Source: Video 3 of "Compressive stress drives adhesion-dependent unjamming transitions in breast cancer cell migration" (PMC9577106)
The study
The authors press on confluent monolayers of breast epithelial cells, human non-tumorigenic MCF10A and mouse metastatic cancer 4T1, and test how this affects collective migration, cell shape, cell–cell adhesion and traction on the substrate.

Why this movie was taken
It is one of four scratch-wound movies (each cell line, with and without compression). Here a confluent MCF10A monolayer was scratched with a p-200 pipette tip, then compressed at 1,200 Pa by a weight resting on an agarose gel cushion over the cells. Nuclei are labelled with Hoechst 33342 (white on black); cell bodies and membranes are not labelled. Single panel, fluorescence, 4x objective, one frame every 30 min; the printed clock (read as h:min) runs from 00:00 to 15:00. No scale bar.

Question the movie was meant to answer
How do the wound edges and the cells in the sheet behave over time after scratching under compression?

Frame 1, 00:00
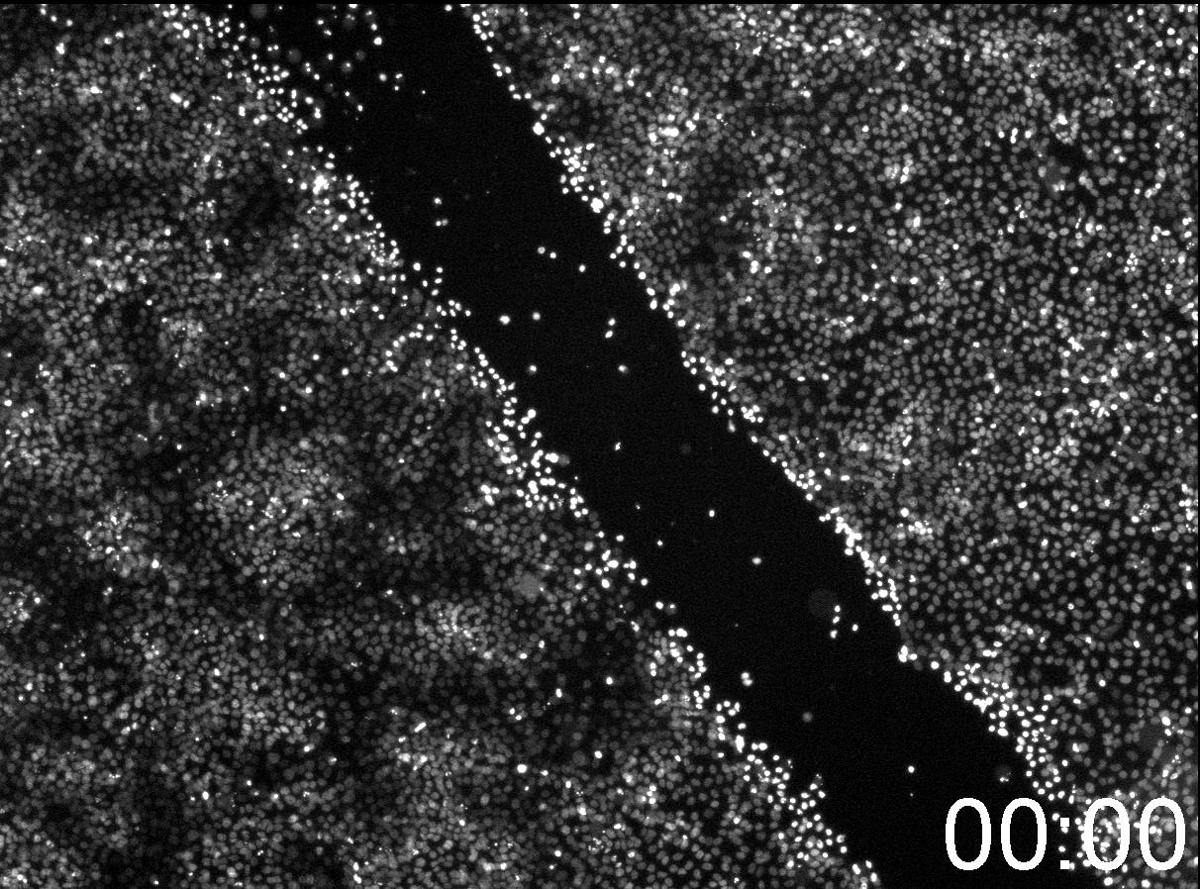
This is a sheet of MCF10A cells, non-tumorigenic human breast epithelium, from which a pipette tip has torn a strip. In such sheets, cadherin junctions couple each cell's actomyosin to its neighbours', and integrins grip the substrate. Losing neighbours on one side normally lets edge cells extend Rac-driven lamellipodia and pull followers along, while crowded cells behind spread into the freed space. The experiment asks how a 1,200 Pa load from above alters this collective advance. Hoechst marks only DNA, so nuclear positions must stand in for cell movement; protrusions, junctions and forces stay unseen.

The wound is fully open, with two margins and dozens of scattered nuclei between them, probably loose cells. The sheet behind is confluent, with denser patches where nuclei blur together, perhaps from piling up or uneven focus. Nuclei lining both cuts are much brighter and often smaller and rounder than those inside. Scratched edges of the uncompressed MCF10A movie also start with a bright rim, so injury that condenses chromatin or lets in dye is a likely cause.

More surprising for a fresh wound, many nuclei deep in the sheet are also small and bright or broken into clusters of specks, like apoptotic nuclei. A tip touching only the strip would not do this at once, so the sheet looks stressed for longer than the printed 00:00 implies.

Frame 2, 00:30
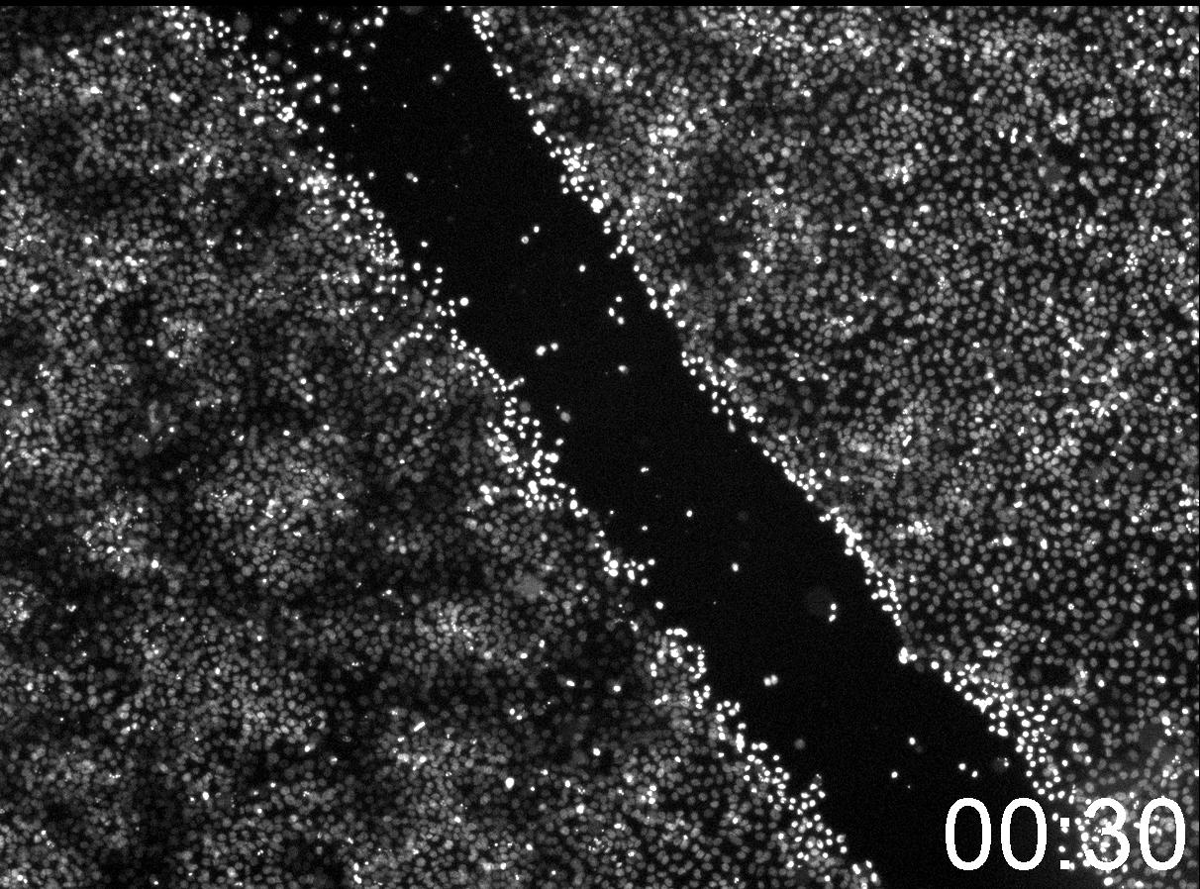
The sheet is not closing the wound: both fronts hold their ground over this half hour, and along the less ragged margin the edge nuclei are almost unchanged one for one. A front need not advance this early; the uncompressed MCF10A movie also shows almost no narrowing in its first half hour, and edge cells could be extending lamellipodia that Hoechst would miss.

The stillness inside the sheet is more telling. About four nuclei in five stay within a fifth of a nuclear diameter of a previous position, against fewer than two in five in the uncompressed movie, whose cells jostle even before the front moves. These cells therefore already look restrained or unable to move. The clusters of bright specks deep in the sheet also hold their shape, as fragmented dying nuclei would if nothing cleared them.

The ragged rim is less settled: a few bright nuclei shift relative to neighbours and a small group juts into the gap, while dimmer nuclei behind stay put. This looks more like loosely attached cells than a coordinated advance. Inside the wound, many scattered nuclei move several nuclear diameters in differing directions or disappear, while a few stay fixed. The movers are probably detached cells drifting in fluid, although crawling by some cannot be excluded.

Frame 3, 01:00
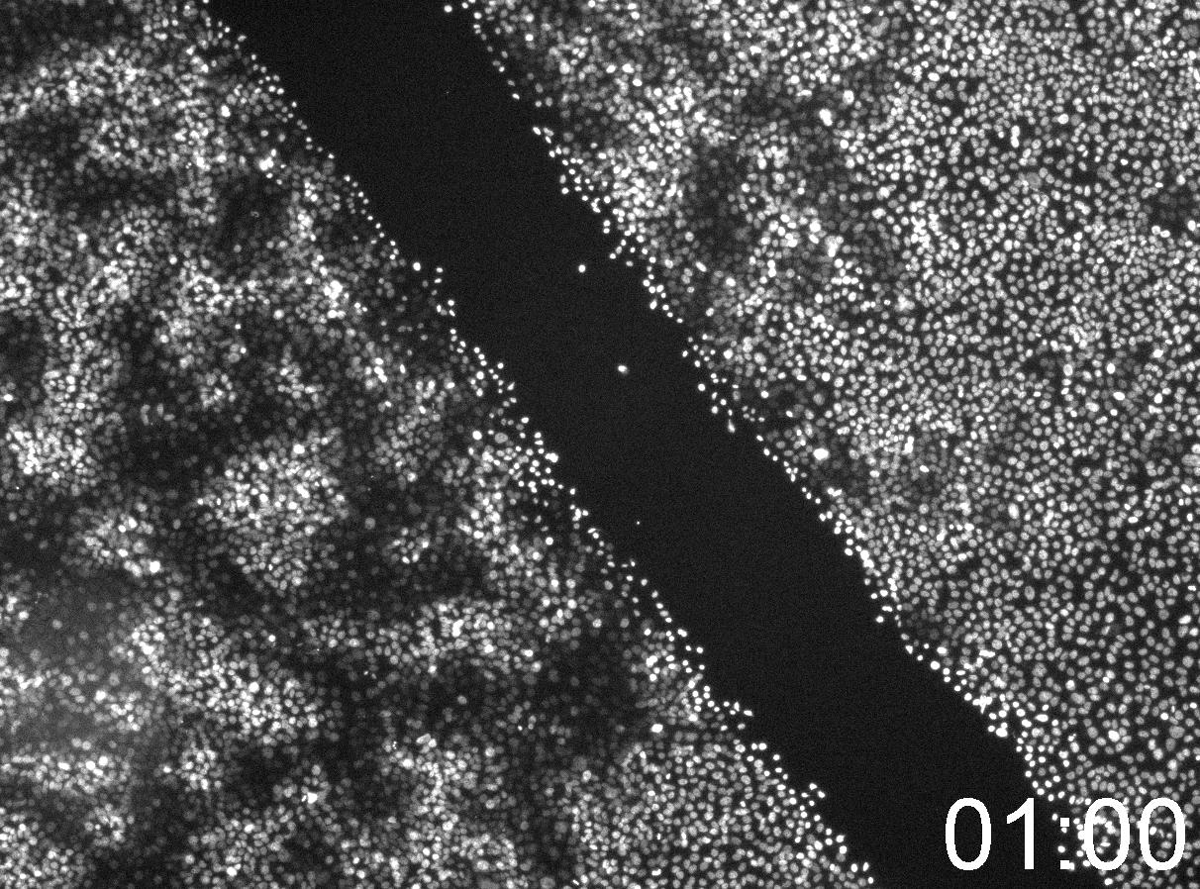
The sheet differs so completely from 00:30 that this looks like a break in the recording rather than half an hour of biology. Only about one nucleus in eight has a counterpart in the same place, against four in five over the previous half hour, yet both margins follow the same line and two nuclei in the gap sit exactly where they did. A live sheet could hardly rearrange throughout and leave its outline untouched. The interior has also lost its bright, fragmented nuclei and is filled with evenly spaced oval ones, and dying nuclei do not reassemble. The two opening frames therefore probably belong to a different time in the same field, and the empty wound need not mean that loose cells were washed away.

Taken by itself, this is how a recently scratched sheet should look. The gap is almost empty, the interior nuclei are mostly intact, and a thin line of small, bright nuclei, probably injured by the tip, edges both cuts. The front has not visibly advanced.

Interior nuclei look brighter than before, but the empty gap brightened too, so greater dye uptake cannot be inferred. The ragged side alternates between sharp and blurred patches, probably because the sheet lies unevenly in depth; pressing by the gel could cause this, as could focus.

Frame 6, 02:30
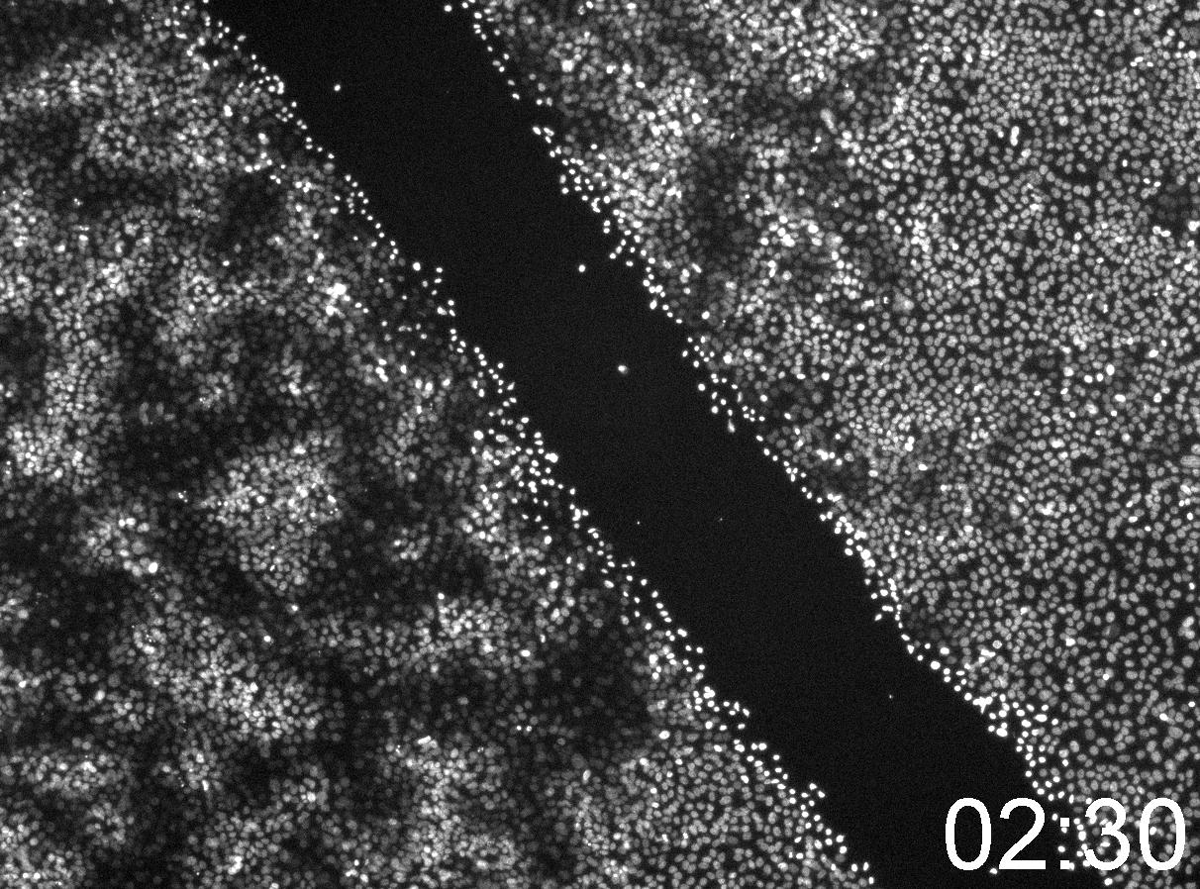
The MCF10A sheet is still not closing the wound. Two and a half hours after scratching, both margins lie where they were at 01:00, and inside the sheet most nuclei keep the same neighbours. This stillness reaches beyond the edge: cells also show little of the jostling common in uncompressed epithelia, so the simple post-wound lag looks less sufficient. Compression may be limiting protrusion or cell rearrangement, but injury could do the same.

Along both cuts, small bright nuclei now extend a few cells deeper in places. With the margin fixed, cells just behind it are probably condensing their chromatin or leaking in dye, so damage may be spreading inward; general dimming of the interior sharpens this contrast. A few nuclei appear briefly in the gap and move or vanish, as drifting cells would, while the two anchored ones stay.

The patches of sharp and blurred nuclei also persist, which favours a stably uneven sheet over momentary refocusing.

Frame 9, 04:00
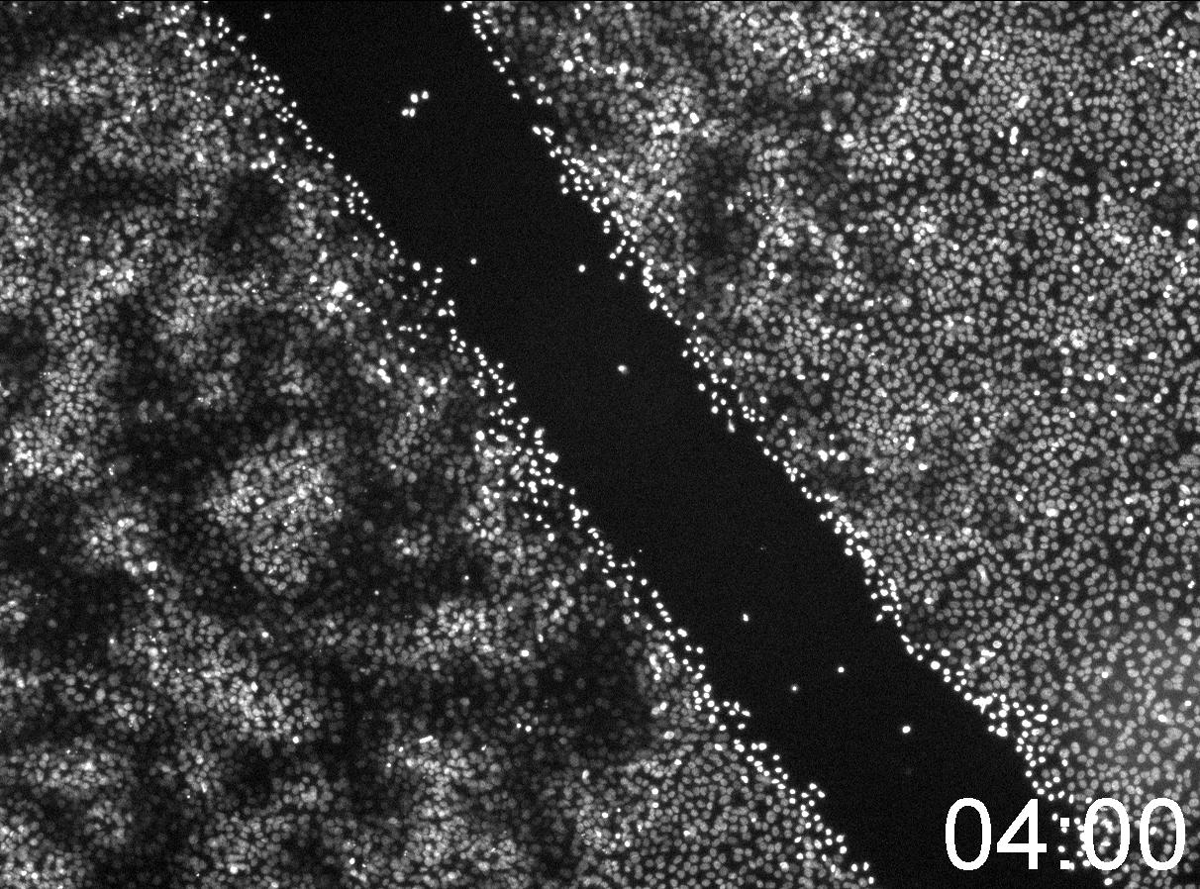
The MCF10A sheet stays arrested: four hours after scratching, the nuclei lining both cuts sit almost exactly where they did at 02:30, and interior cells largely keep their neighbours. In many uncompressed epithelia the front would be moving by now, so a lasting block is becoming likelier than a long lag. Load-limited protrusion, or a rim of damaged cells that cannot lead, could each explain it.

The rim of small, bright nuclei has not clearly deepened, so the inward spread of damage suggested at 02:30 is not supported over this interval.

More loose nuclei enter the wound from 03:30, including a cluster of four by 04:00. They change position between frames while the margins stay intact, so they are probably shed cells carried in from elsewhere, not migrating edge cells. The wound thus probably remains a fluid-filled channel. The two anchored nuclei still hold. A haze over distant nuclei looks like out-of-focus light, not dye uptake.

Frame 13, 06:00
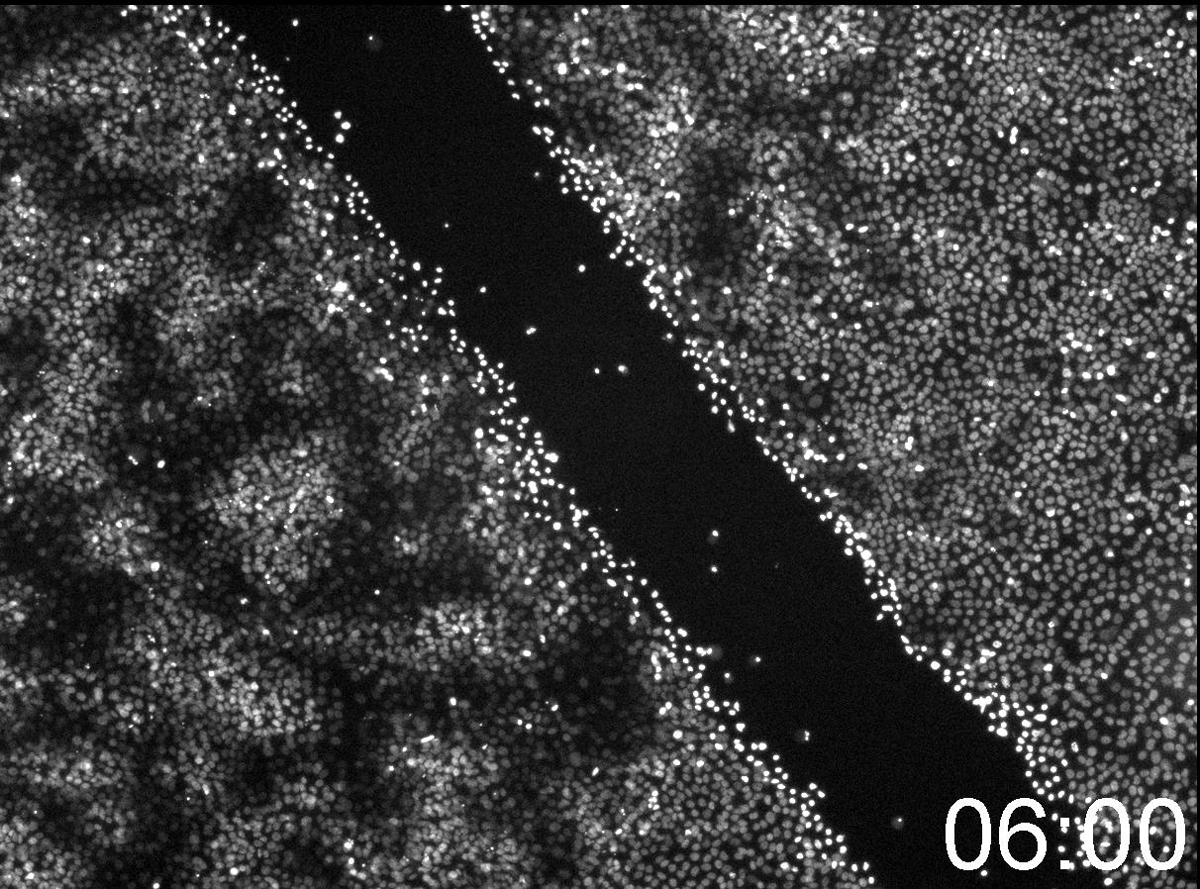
The MCF10A sheet remains arrested at six hours, and the block now seems to reach beyond the injured edge. The same small, bright nuclei line both cuts, and the dimmer nuclei behind them neither push through nor overtake them, while interior cells largely keep their neighbours. In other epithelia, healthy followers usually clear or bypass dying edge cells within hours, so a damaged rim alone explains this less well. The load probably also restrains the cells behind, perhaps by limiting protrusion or rearrangement, though without an uncompressed comparison or an actin label this stays a guess.

Loose cells keep travelling in the wound. A small clump moves back and forth along it, largely staying together, and several nuclei blur into halos as if above the focal plane. Reversing paths and varied heights fit drift in fluid better than crawling. The two anchored nuclei stay put. The haze over distant nuclei fades while the cells beneath hold position, supporting out-of-focus light.

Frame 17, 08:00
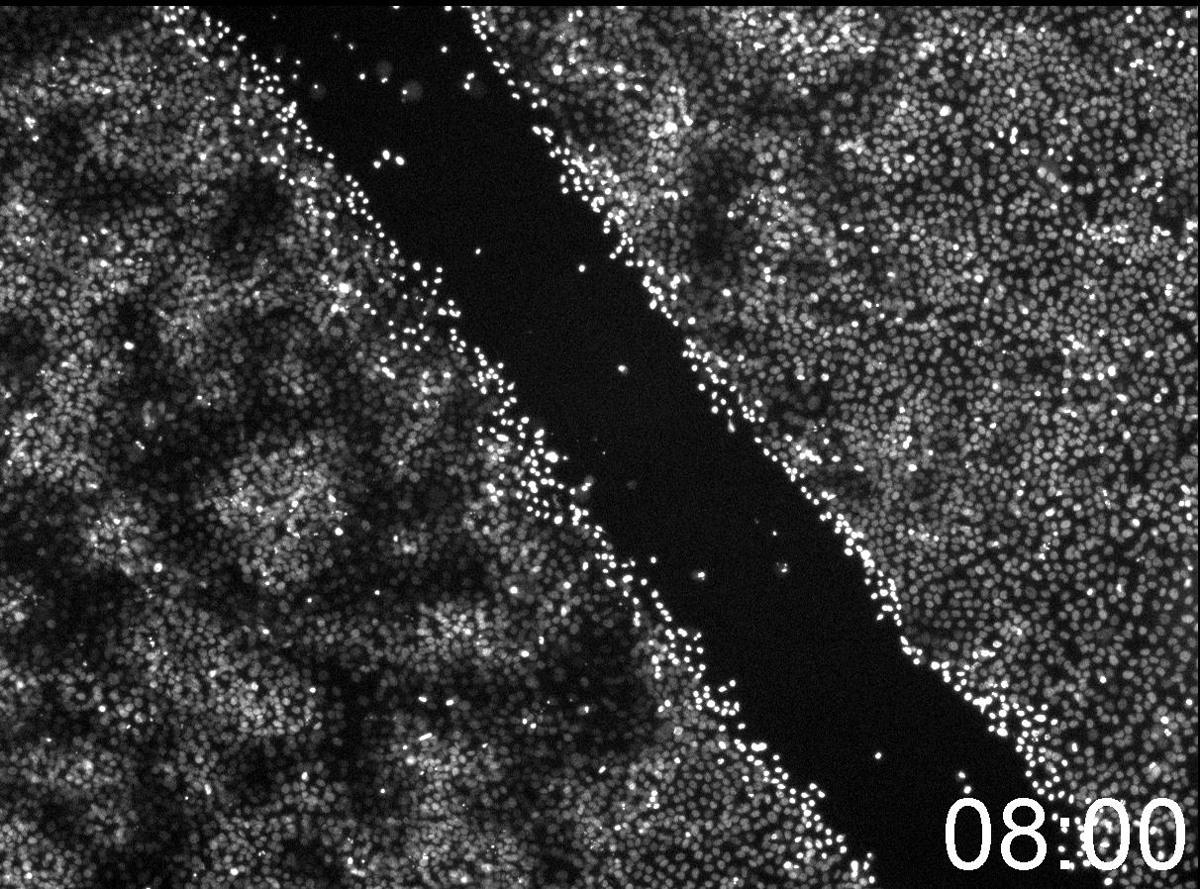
The MCF10A sheet stays arrested through eight hours, so stalled migration now looks like its settled state. The same small, bright nuclei still line both cuts, with no dimmer followers ahead of them, and cells farther back keep their neighbours, shifting by less than a tenth of a nuclear diameter over these two hours. Cells are therefore neither advancing as a front nor streaming toward the gap from behind.

Deep in the less ragged side, cells are slowly being lost. The share of nuclei that are condensed and bright rises from about 12% to 14%, having been near 9% at 02:30, and many stay bright or break into specks at the same spot for hours. Mitotic chromosomes normally decondense within about an hour, so the lasting ones are more probably dying cells, though the briefly bright ones could include divisions or cells passing above the sheet. Most interior nuclei remain dim and oval, which argues against wholesale death as the cause of arrest, although Hoechst cannot show whether they are metabolically healthy.

Loose nuclei in the wound roughly double, several gathering toward one end as blurred halos while others come and go along it. The margins lose no obvious stretch of cells, so these probably drifted in. The two anchored nuclei have not moved.

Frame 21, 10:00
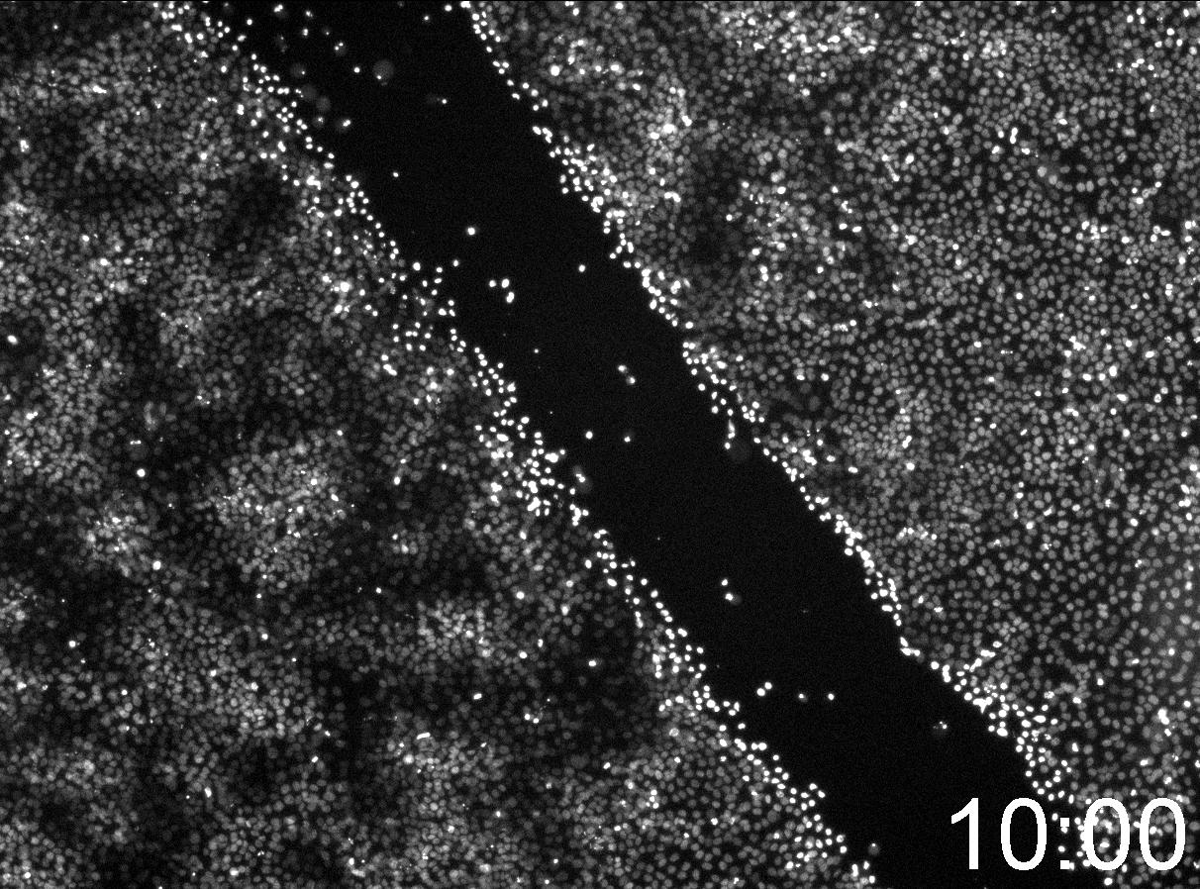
The MCF10A sheet remains arrested at ten hours, with no nuclei advancing beyond either margin. A short line of bright nuclei running inward from the notch in the less ragged margin keeps almost the same arrangement throughout, so cells there are scarcely exchanging neighbours. Both the edge and the tissue behind it therefore still look immobile.

Inside the sheet, some speckled nuclei stay speckled in place for the whole two hours. Chromosome condensation normally resolves faster than that, so these are more probably fragmented apoptotic nuclei, retained because the sheet is static; Hoechst alone cannot confirm this.

In the wound, a trio of loose cells leaves the end where they had gathered and travels along it in uneven steps, keeping roughly the same spacing. A small clump farther along moves the same way, which fits shared fluid drift better than independent crawling. The two anchored nuclei hold, so the substrate itself has not shifted.

